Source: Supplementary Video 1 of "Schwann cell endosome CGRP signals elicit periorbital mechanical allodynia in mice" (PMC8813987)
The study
The authors ask which cells CGRP acts on in peripheral tissue in models of migraine-related pain, and what signalling follows, using mice and cultured cells including human Schwann cells.

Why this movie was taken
It is part of the test of whether cultured primary human Schwann cells have a working CGRP receptor. Cells carry a virally delivered green cAMP sensor (Green Upward cADDis, brighter when cAMP rises). Single-channel widefield fluorescence is shown in false colour, from dark blue/purple (low) through orange to white (high); colour bar 80 to 3500 relative fluorescence units (RFU). Arrows mark six regions of interest, ROI-1 to ROI-6; the inset plots the signal of each against time. Cells are challenged with 100 nM CGRP after a baseline of about 30 s, then 1 µM isoproterenol (a beta-adrenoceptor agonist) at nearly 5 min; dashed lines in the inset mark the additions. One image every 5 s; printed clock 00:00 to 07:00 min. Scale bar 150 µm.

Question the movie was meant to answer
Does the cAMP signal in individual cells change after each addition, and if so how fast, by how much, and how alike are the cells?

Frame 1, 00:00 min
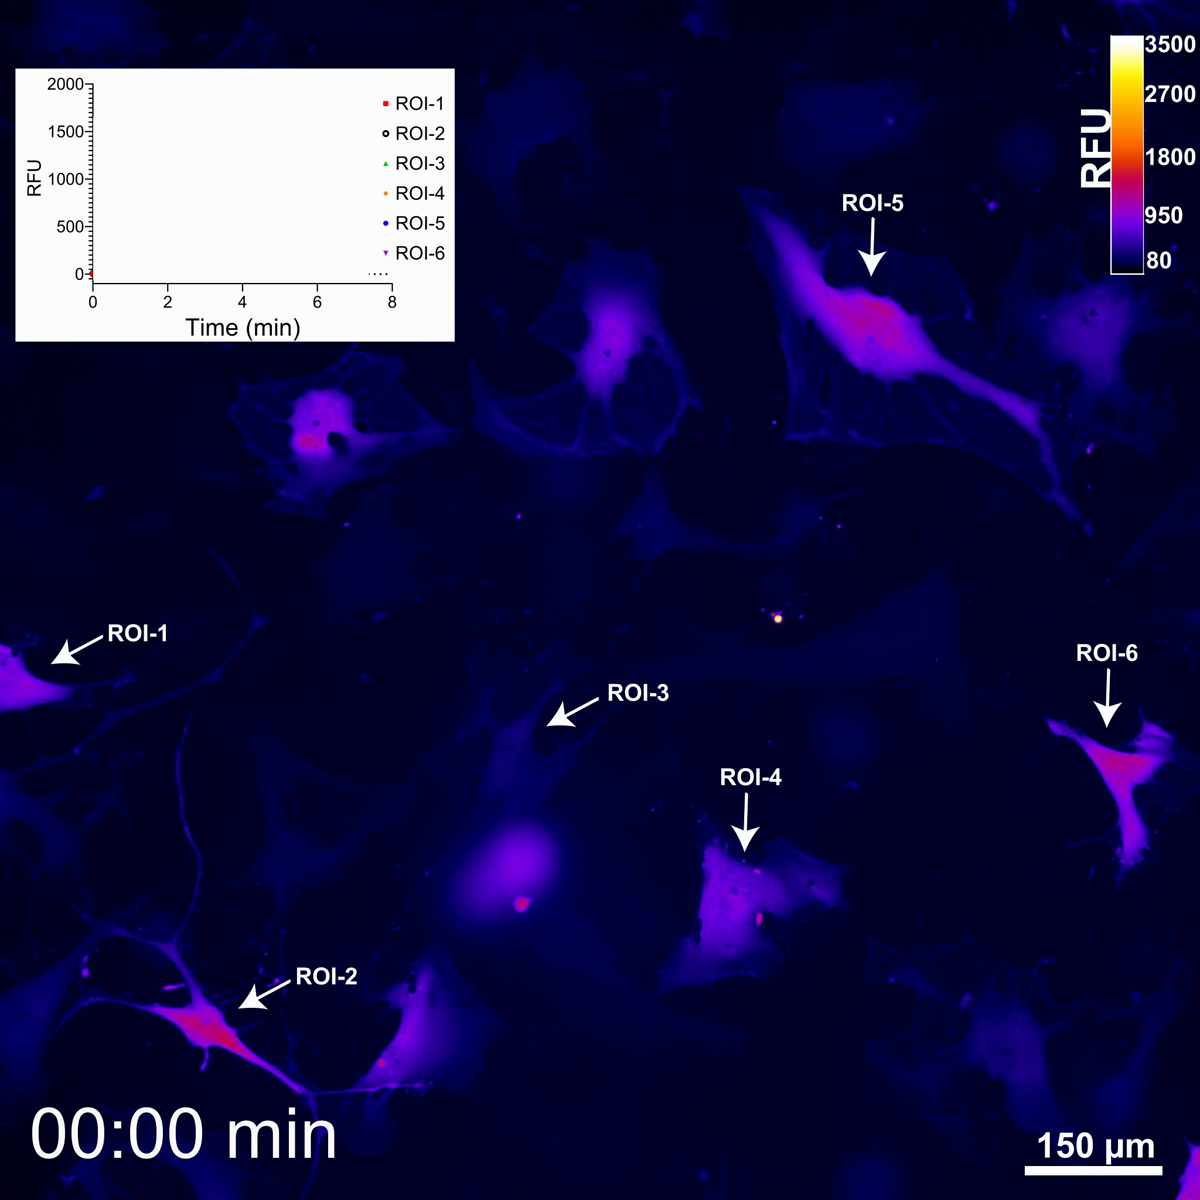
These cultured human Schwann cells are at rest, before any ligand, and the question is whether they carry a working CGRP receptor. In other cells that receptor is the G-protein-coupled protein CLR paired with RAMP1. CGRP binding activates Gs, which drives adenylyl cyclase to make cAMP. cAMP then activates effectors such as PKA, while phosphodiesterases degrade it, so the level at any moment reflects the balance of synthesis and breakdown. cADDis brightens as that level rises. Isoproterenol will later engage beta-adrenoceptors, also typically Gs-coupled, testing whether the cells can raise cAMP by a separate receptor.

The cells differ in form and resting signal. ROI-2 has a compact body with long, thin processes, ROI-5 is a large spindle bordered by a thin, spread lamella, ROI-4 is flatter, and ROI-3 barely rises above background. These differences probably reflect mostly how much sensor each cell expresses and, in widefield, how thick it is, since cell bodies outshine thin lamellae; they cannot be read as differences in resting cAMP. The inset starts near zero although the marked cells already fluoresce, so it presumably plots change from baseline. Each cell therefore has to serve as its own control, and a single frame cannot yet show that its baseline is steady.

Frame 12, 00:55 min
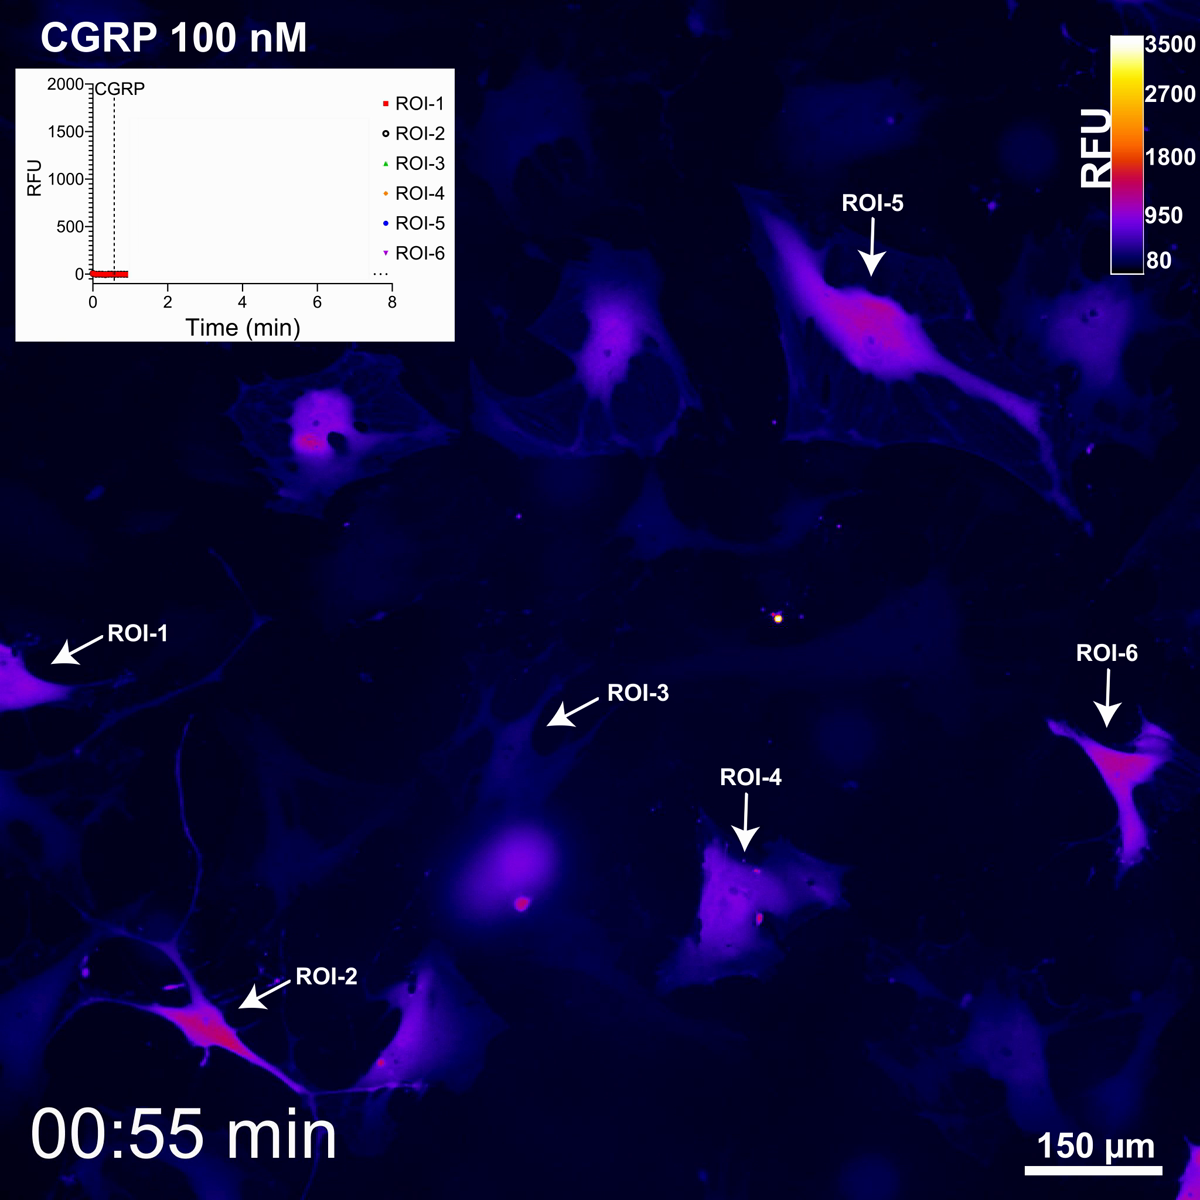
The Schwann cells hold a steady cAMP signal through the baseline, and they have not visibly responded in the first 20 s or so after CGRP, added at about 00:35. All six marked cells keep their resting cADDis signal, the unmarked neighbours do too, and the overlapping traces stay near zero across the dashed line. The flat baseline answers the earlier doubt: there is no drift or bleaching large enough to matter on this scale, and adding the solution did not disturb the signal or the cells' shape.

This silence does not yet argue against a CGRP receptor. The peptide must mix and reach the cells, and cAMP must then outpace phosphodiesterases and bind enough sensor to register. In other cells, Gs-driven cAMP rises often take tens of seconds to become visible. A delay of this kind is probable, but absent or weakly coupled receptors would look the same so far, and a rise of a few tens of RFU would be hard to see on this plot.

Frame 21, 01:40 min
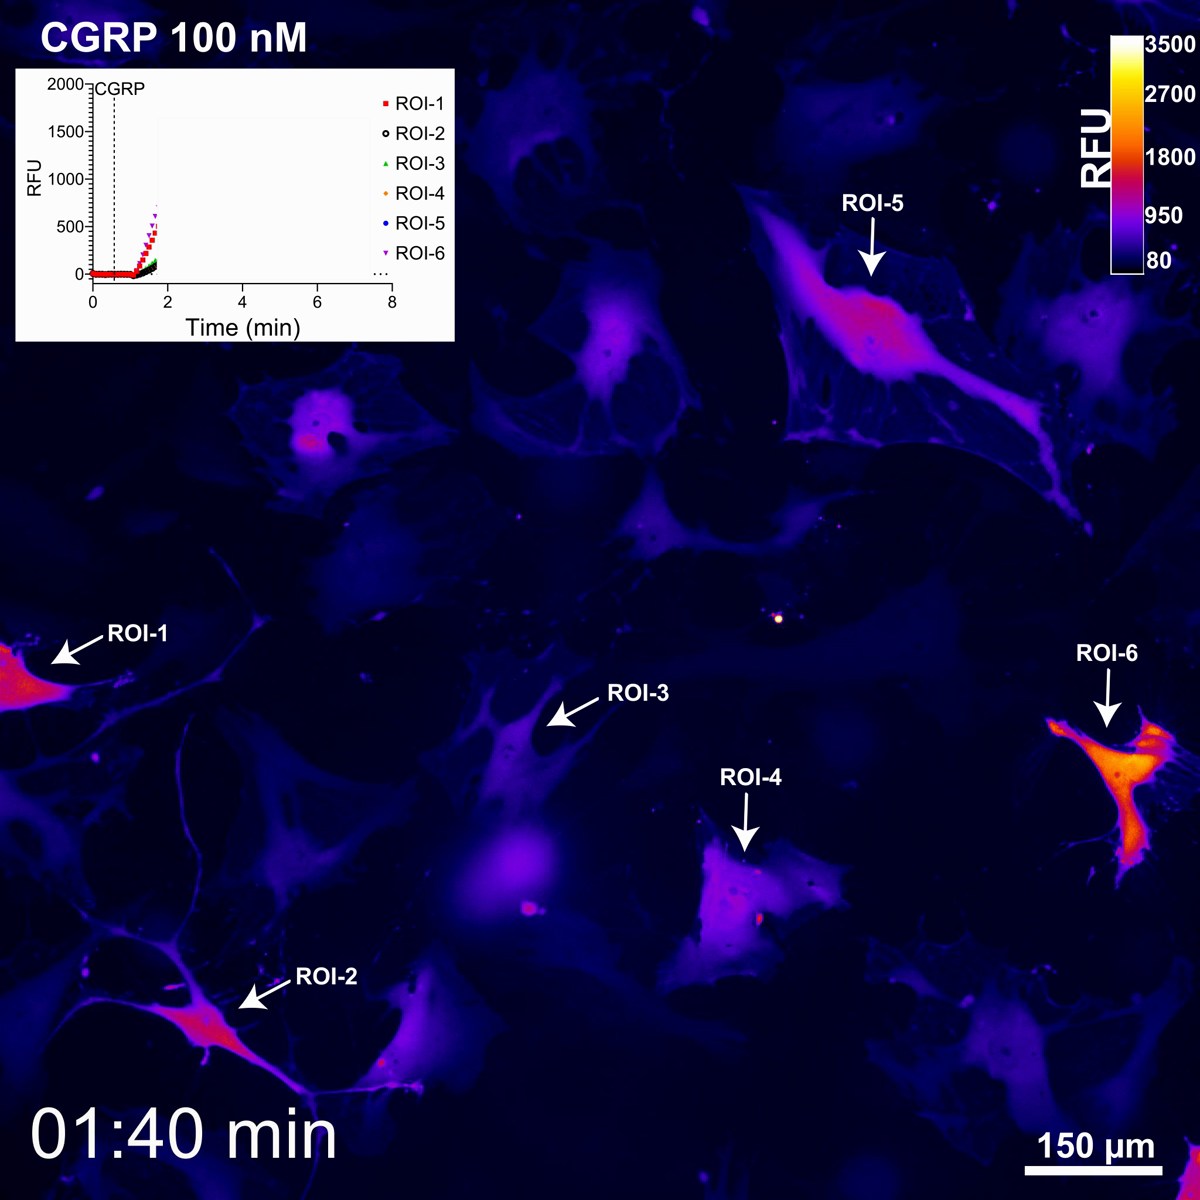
The Schwann cells are now making cAMP in response to CGRP, so the earlier silence was a delay. cADDis starts to climb at about 01:10, some 35 s after the marked addition, and is still climbing at 01:40, which means synthesis is outpacing phosphodiesterases. Just before the climb, at 01:05, the whole field dims by 2–3%, perhaps as the added fluid disturbs the optics; if so, part of the delay is delivery rather than signalling. The rounded, out-of-focus cell below ROI-3 shows no rise, which argues against a field-wide brightening.

The cells differ sharply. ROI-6 has gained roughly 600 RFU and ROI-1 about 450, while the others have gained around 140 or less. Relative to its dim baseline, however, ROI-3 has about doubled, just as ROI-1 has, and several faint unmarked neighbours have risen two- to threefold. Sensor amount alone cannot explain the rest: ROI-2 and ROI-5 began at least as bright as ROI-6 yet have risen only about 15–30%, against its nearly 2.5-fold. Receptor number, cyclase or phosphodiesterase activity probably differ between cells. ROI-6 brightens through body and processes together, with no cAMP gradient resolved.

This supports a Gs-coupled CGRP receptor, but without an antagonist, CLR/RAMP1 cannot be separated from the CGRP-sensitive amylin receptor AMY1 (PMC9128745).

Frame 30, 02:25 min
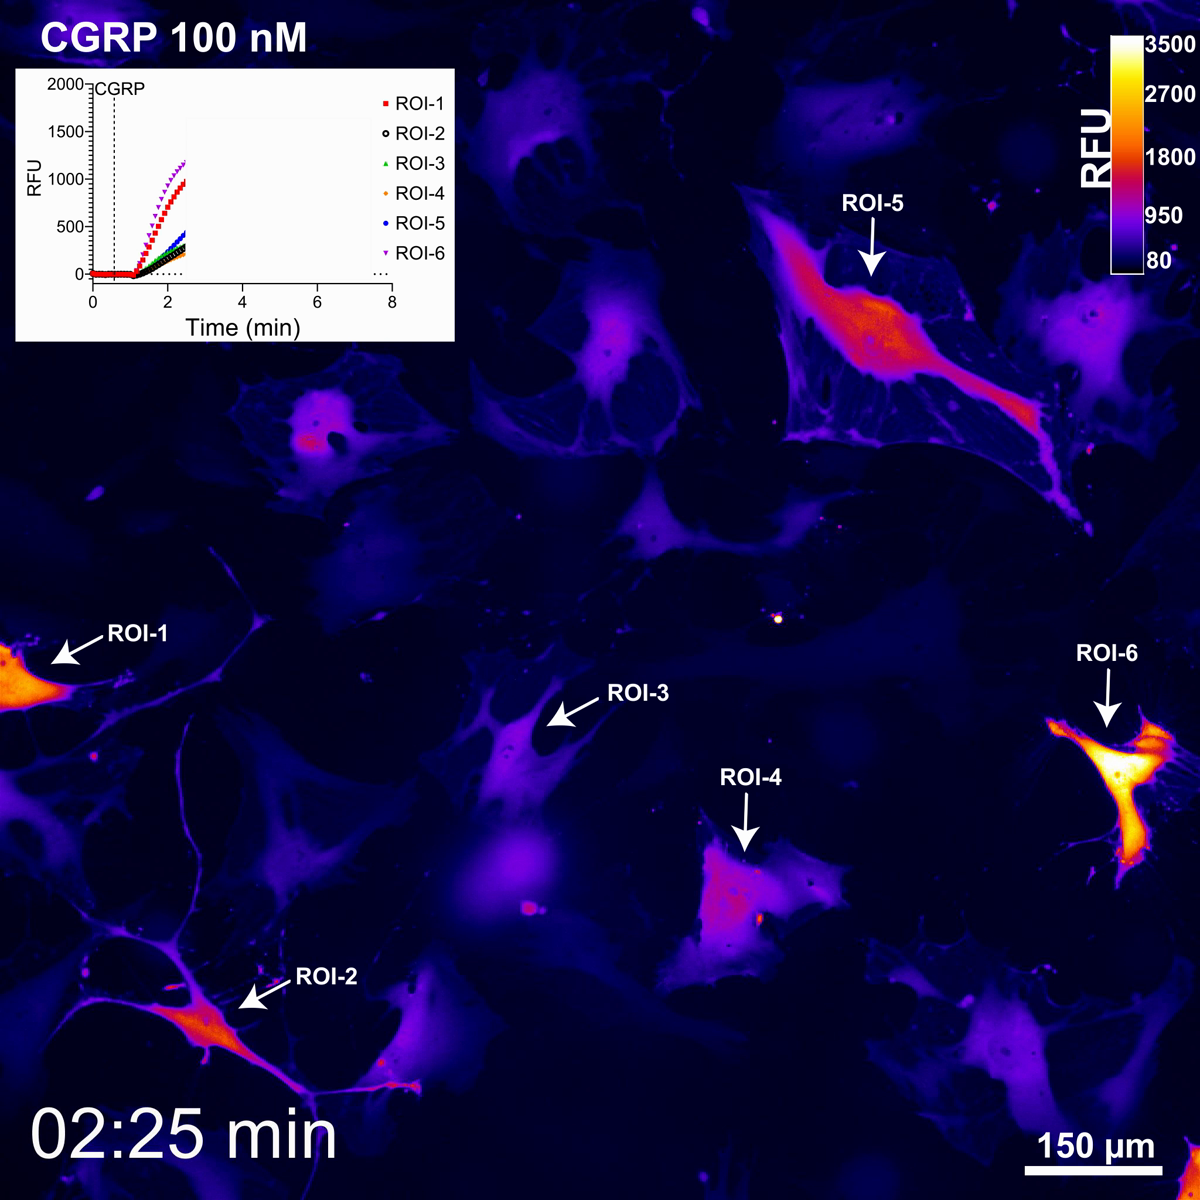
The Schwann cells are still accumulating cAMP nearly two minutes after CGRP, but at different paces. ROI-6 has gained nearly 1,200 RFU and ROI-1 about 950, and both climbs are now slowing. Their synthesis is probably being caught up by phosphodiesterases, which PKA can stimulate in other cells (PMC4346272); early receptor desensitisation or a sensor nearing saturation would bend the traces the same way. ROI-3 bends in step with them: it has gained under 300 RFU, yet that is about threefold its dim baseline, as in ROI-1, so its small gain mostly reflects how little sensor it carries.

ROI-5 has instead sped up, from about 100 to over 400 RFU, and pulled ahead of ROI-2 and ROI-4, which have reached roughly 200 to 270 RFU and are still rising. Sensor amount would scale a trace without changing its shape, so these differing time courses point to differences in cAMP handling, or in how the sensor reads it.

ROI-5 brightens through its body and thick process together, with no spreading front resolved. No cell visibly changes shape.

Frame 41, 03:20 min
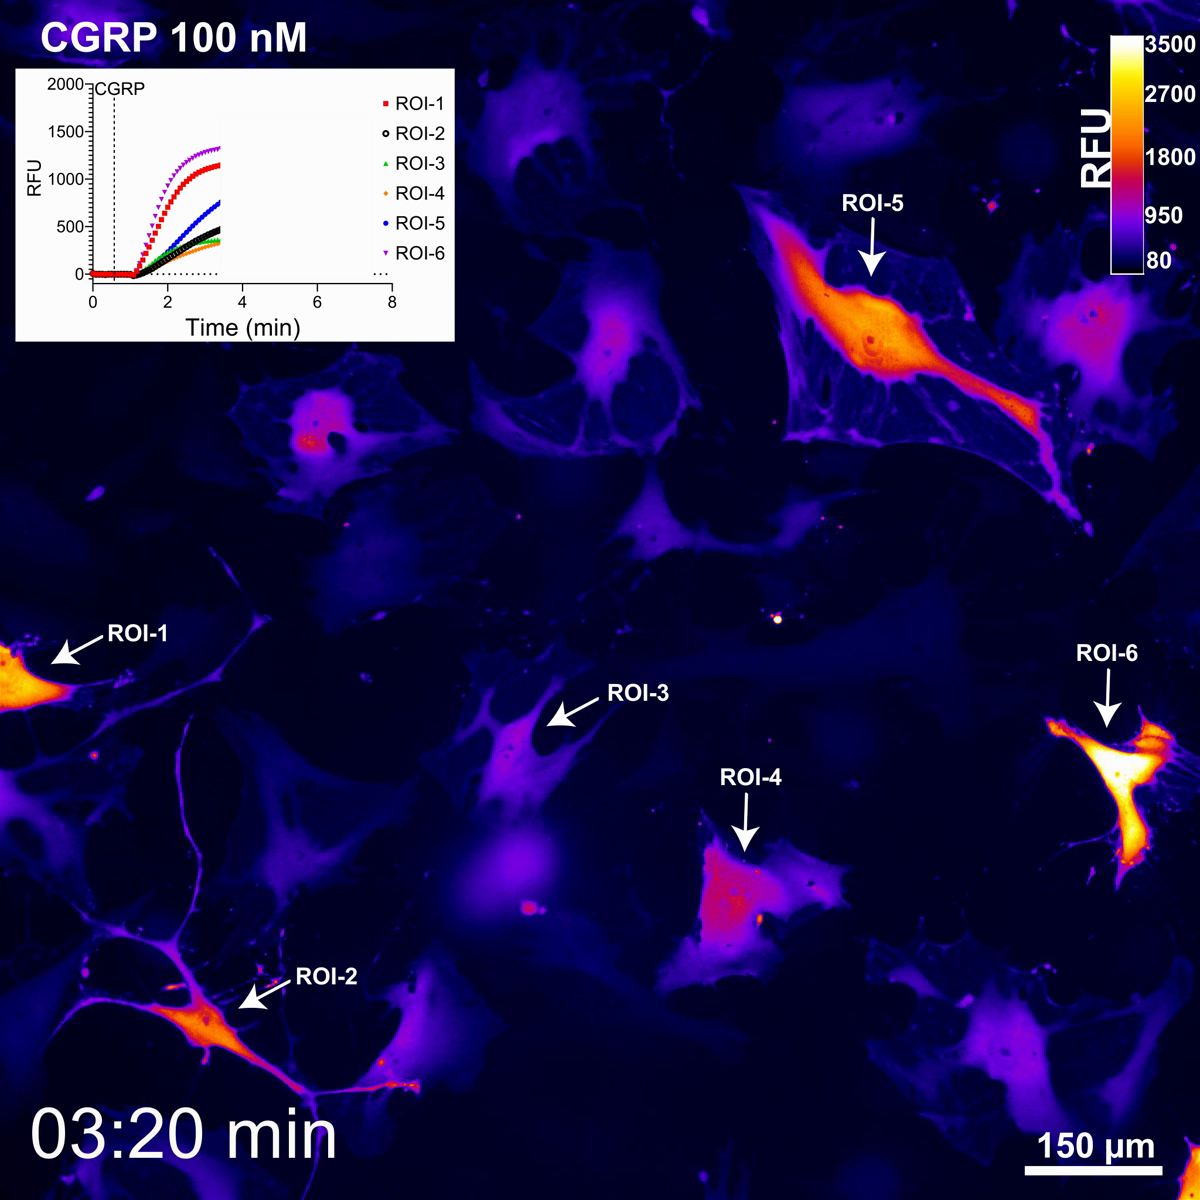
The Schwann cells' cAMP responses to CGRP now separate by timing as well as size. ROI-6 and ROI-1 are approaching plateaus near 1,300 and 1,150 RFU, so synthesis and phosphodiesterase breakdown are probably coming into balance, with CGRP presumably still present. Sensor saturation remains possible; isoproterenol could help, since a further rise would show the sensor has room left.

ROI-3 also levels off, at only about 350 RFU. Scaled to its own baseline it stands near 3.4-fold, close to ROI-1's 3.5 and ROI-6's 3.9, so these three cells form one fast group despite very unequal RFU gains.

ROI-5 climbs on from just over 400 to about 750 RFU, brightening through its body and process, while ROI-2 reaches roughly 450 and ROI-4 just over 300, both still rising and both still below twofold. Fewer receptors or weaker cyclase coupling could explain their slow accumulation. The unmarked neighbour beside ROI-5 brightens at much the same pace as ROI-5, so responsiveness extends beyond the selected cells.

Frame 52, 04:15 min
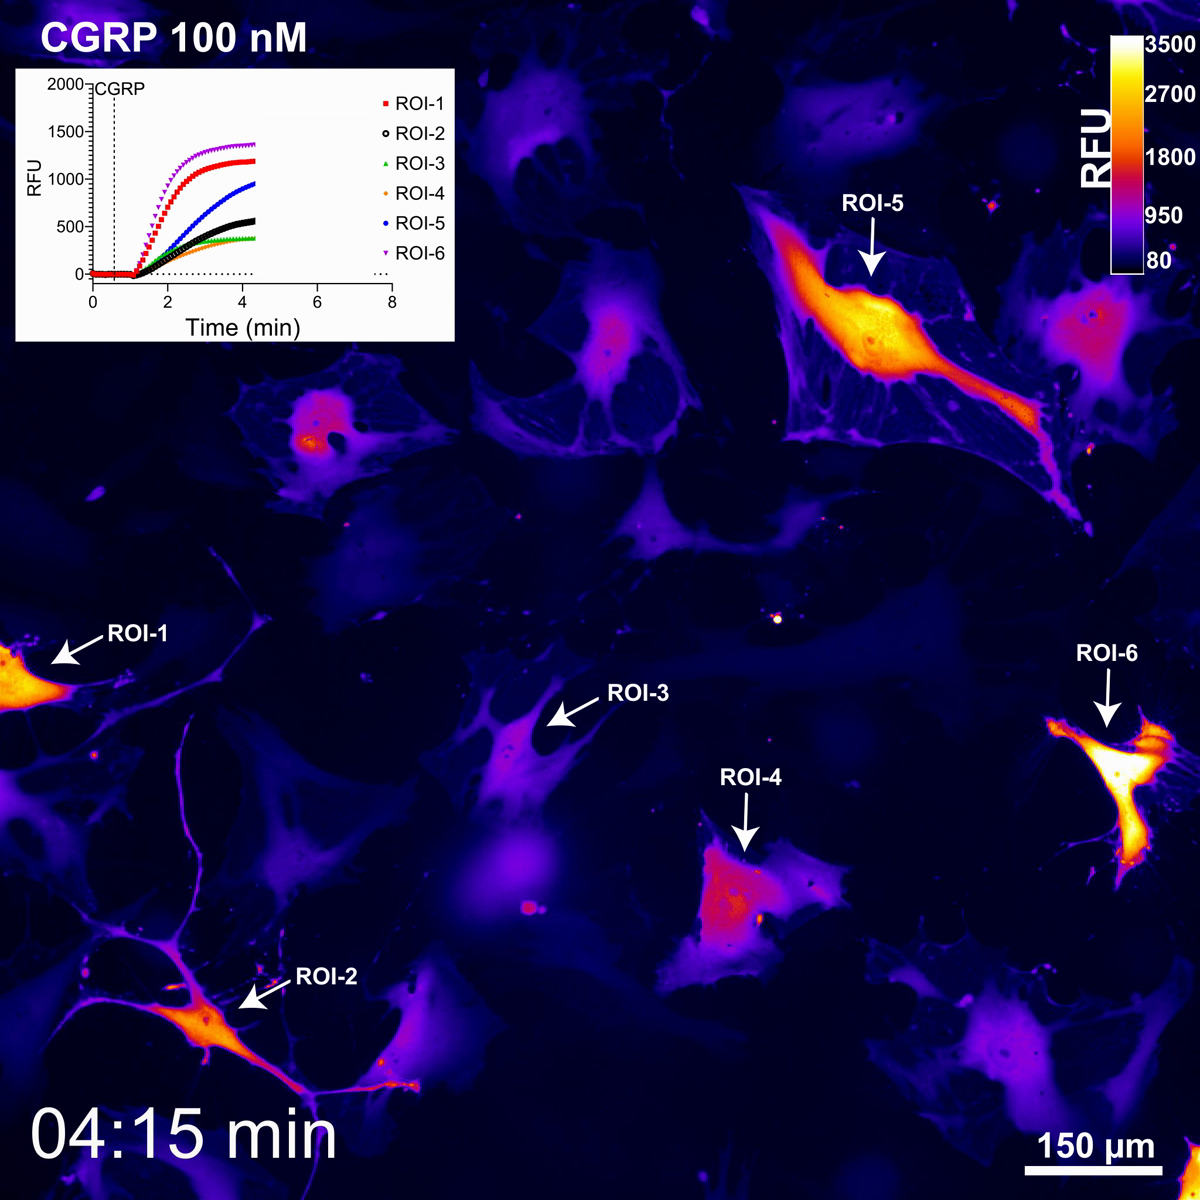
The Schwann cells that responded fastest to CGRP now hold raised cAMP. ROI-6 and ROI-1 have added only about 50 RFU each, settling near 1,350 and 1,190, and ROI-3 stays near 370. None has declined more than three and a half minutes after the peptide was added, so synthesis is probably matching phosphodiesterase breakdown without strong receptor desensitisation, although a saturated sensor could hide a modest fall.

The slower cells are still accumulating cAMP, but now decelerating. ROI-5 gains about 200 RFU to reach roughly 950, against some 350 over the previous 55 s, and ROI-2 reaches about 560. ROI-4 has caught up with ROI-3 by a slower route, and from a brighter baseline, so equal RFU gains do not mean equal cAMP responses. An unmarked cell with a dark, vacuole-like hole also brightens slightly.

Because ROI-5 and ROI-2 have not levelled off, an isoproterenol effect in them would have to appear as a steeper climb, not merely a further rise.

